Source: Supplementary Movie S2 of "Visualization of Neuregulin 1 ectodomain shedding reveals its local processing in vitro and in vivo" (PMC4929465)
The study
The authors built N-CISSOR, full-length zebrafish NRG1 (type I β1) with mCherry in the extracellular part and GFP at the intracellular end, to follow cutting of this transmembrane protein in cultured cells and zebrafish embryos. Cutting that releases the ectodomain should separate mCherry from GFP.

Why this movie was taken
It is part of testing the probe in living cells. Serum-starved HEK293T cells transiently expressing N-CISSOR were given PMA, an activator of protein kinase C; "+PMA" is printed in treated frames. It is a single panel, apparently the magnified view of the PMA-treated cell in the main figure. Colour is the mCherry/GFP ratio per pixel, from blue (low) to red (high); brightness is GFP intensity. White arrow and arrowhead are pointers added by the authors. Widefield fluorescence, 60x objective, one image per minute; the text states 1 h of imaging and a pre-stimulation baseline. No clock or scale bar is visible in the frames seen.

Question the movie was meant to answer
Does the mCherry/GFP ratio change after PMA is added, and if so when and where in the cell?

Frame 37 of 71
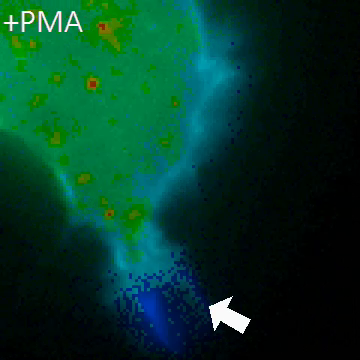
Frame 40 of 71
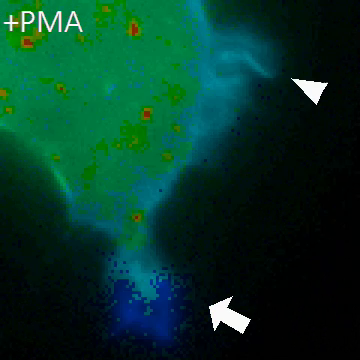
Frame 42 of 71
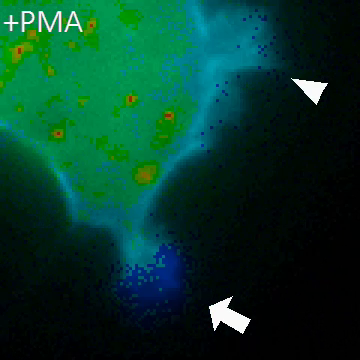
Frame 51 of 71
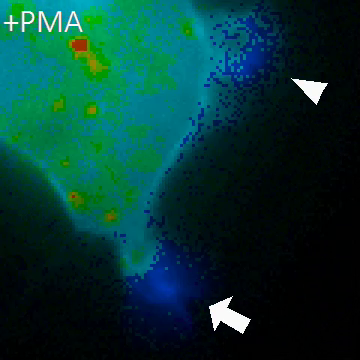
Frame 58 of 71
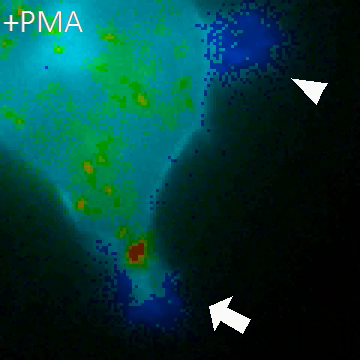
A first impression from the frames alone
A steep, long-lived ratio boundary separates depleted ruffle membrane from the cell body. Seen: the fan's tip stays at the lowest level through retraction and regrowth while the neck stays higher for over 30 minutes. From about frame 55 the side sheet meets the cell body at a similarly abrupt border. Known: free membrane proteins normally mix by diffusion on such scales within minutes. Inference: continued local cleavage, an actin or curvature barrier at the base, or anchoring of stubs could maintain it. A simpler explanation is vertical overlap: thick cytoplasm with intact probe raises the neck and body values, and the stepped scale sharpens the border.

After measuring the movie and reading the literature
Colour border at ruffle base: overlap likely contributes
In one cell treated with PMA, two thin ruffles lost the outer tag of the NRG1 probe ahead of the cell body and stayed lower, one of them for over half an hour, but intact probe inside the thicker cell and an eight-step colour scale probably make the border look sharper than it is, so it does not show that the membrane is walled off.

After PMA one cell throws out a ruffling fan and later a side sheet. The first reader saw a steep, long-lived colour border at their bases and asked whether membrane is kept apart. Deciding this needs photobleaching or surface-only labelling; neither exists here, so the cause is untested.

Seen, in 2 of 2 marked protrusions of 1 cell: low ratio that persists. The fan's tip reaches about 0.12 by frame 38 and holds 0.10-0.126 to frame 70, while the neck is 0.19-0.35. The sheet later shows a border about 1 µm wide. Three corrections: the fan is in the second-lowest bin; the neck slopes from high-ratio bodies with low flanks rather than forming a plateau; the contrast fades, fan/body going from 0.43 to 0.60.

Overlap probably contributes. One of one uncleavable-mutant cell has a tip/core ratio of 0.80-0.86 throughout, a step of about one colour bin, and the PMA cell's fan was already at 0.85 of the body before depletion. Thick regions would include intact internal probe and acidic compartments in which GFP is quenched, as the authors describe. Colour bins then harden the edge.

Several results go against overlap alone. The late fan/body contrast exceeds the mutant's. Equal surface ratios would require intact interior to supply 51-85% of body GFP at frame 40 but only 28-57% at frame 70. The rim reads above the fan. Sheet and body can be equally bright at the border. The inhibitor and vehicle cells gave no lower protrusion median, with poor masks, and the mutant's contrast widens slightly. So the body surface probably lagged the fan early on, which is the paper's own result (Fig. 2b'); this is inference, because the internal pool may change.

Repetition is not established. The other wild-type PMA cells show an early blue protrusion but also a largely blue body, judged by eye (Fig. 3e).

With assumed diffusion coefficients the clearing rate predicts an 8-19 µm gradient, so a genuine 1 µm membrane step would favour a barrier or faster local cleavage. The measured width is a threshold crossing in a projected, binned ratio, so it cannot establish such a step. PMC3894945 cites slow diffusion at extreme leading edges, not ruffle bases.

Conclusion: already reported local depletion, persistent in one cell, with a border that overlap and display likely sharpen. A barrier is neither shown nor excluded.

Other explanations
Diffusion barrier or anchored stubs: about 15%. FOR: early contrast exceeds the mutant's; at a fan clearing rate of about 0.05/min, free diffusion with assumed D 0.05-0.3 µm²/s gives a length of 8-19 µm, while the border looks about 1 µm wide. AGAINST: that width is a threshold crossing in a projected, binned ratio; a one-bin tip/core difference exists without cleavage sites; mobility was not measured.
Continued local cleavage balancing diffusion, as the cause of the steep border: about 12%. FOR: the body keeps falling, so shedding continues. AGAINST: the same length estimate gives a gradient wider than the fan.
Display and overlap with uniform surface ratio throughout: about 8%. FOR: overlap evidence. AGAINST: interior share needed at frame 40, and rim above fan.
Background or dim-pixel error: about 5%. FOR: by frame 71, 45% of dim haze pixels are in the fan's bin, and haze by the sheet reads 0.106-0.127. AGAINST: in most earlier frames haze is higher in ratio than the fan, and the sheet border occurs between bright regions.

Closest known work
PMC4929465 (source, opened) is nearest: same preferential protrusion depletion, and the intracellular-mCherry caveat in fish. Left as new: only that the low state lasts over 30 min in one fan while its contrast fades, and that one mutant cell has a weaker standing tip/core difference.
PMC3894945 (opened): membrane-flow model citing abnormally low diffusion of membrane-associated components at the very leading edge, including Weisswange 2005 'The leading edge is a lipid diffusion barrier' (not opened). Differs: extreme edge, not ruffle base; no shedding.
PMC4265843 (opened): actin fence-and-picket hop diffusion; differs: about 58 nm compartments, macroscopic effects of actin drugs generally small.
PMC3596289 (opened): surface MT1-MMP FRET sensor; no protrusion-base border in passages read. It cites a polarised MT1-MMP activity paper (PMC2427332, not openly available).
PMC3046143 (search opening only): PKC-alpha/delta control of ADAM17 shedding.

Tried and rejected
Automatic protrusion masks failed for the PMA, DMSO and GM6001 cells (puncta and neighbouring cells entered); their medians did not support a general static offset. The isolated mutant cell's masks were backed by manual transects. Surface ratio could not be extracted from rim profiles because haze just outside is about 40% of body intensity. The added-interior estimate at the sheet base failed where sheet and body were equally bright (frame 57). My first draft called S3 wild type a case without a border; on checking, that was by eye, the frames are mixed, and the intensity mask in a check drops dim protrusions, so the claim is withdrawn. Palette brightness is even between bins within about 5% and does not explain the border.

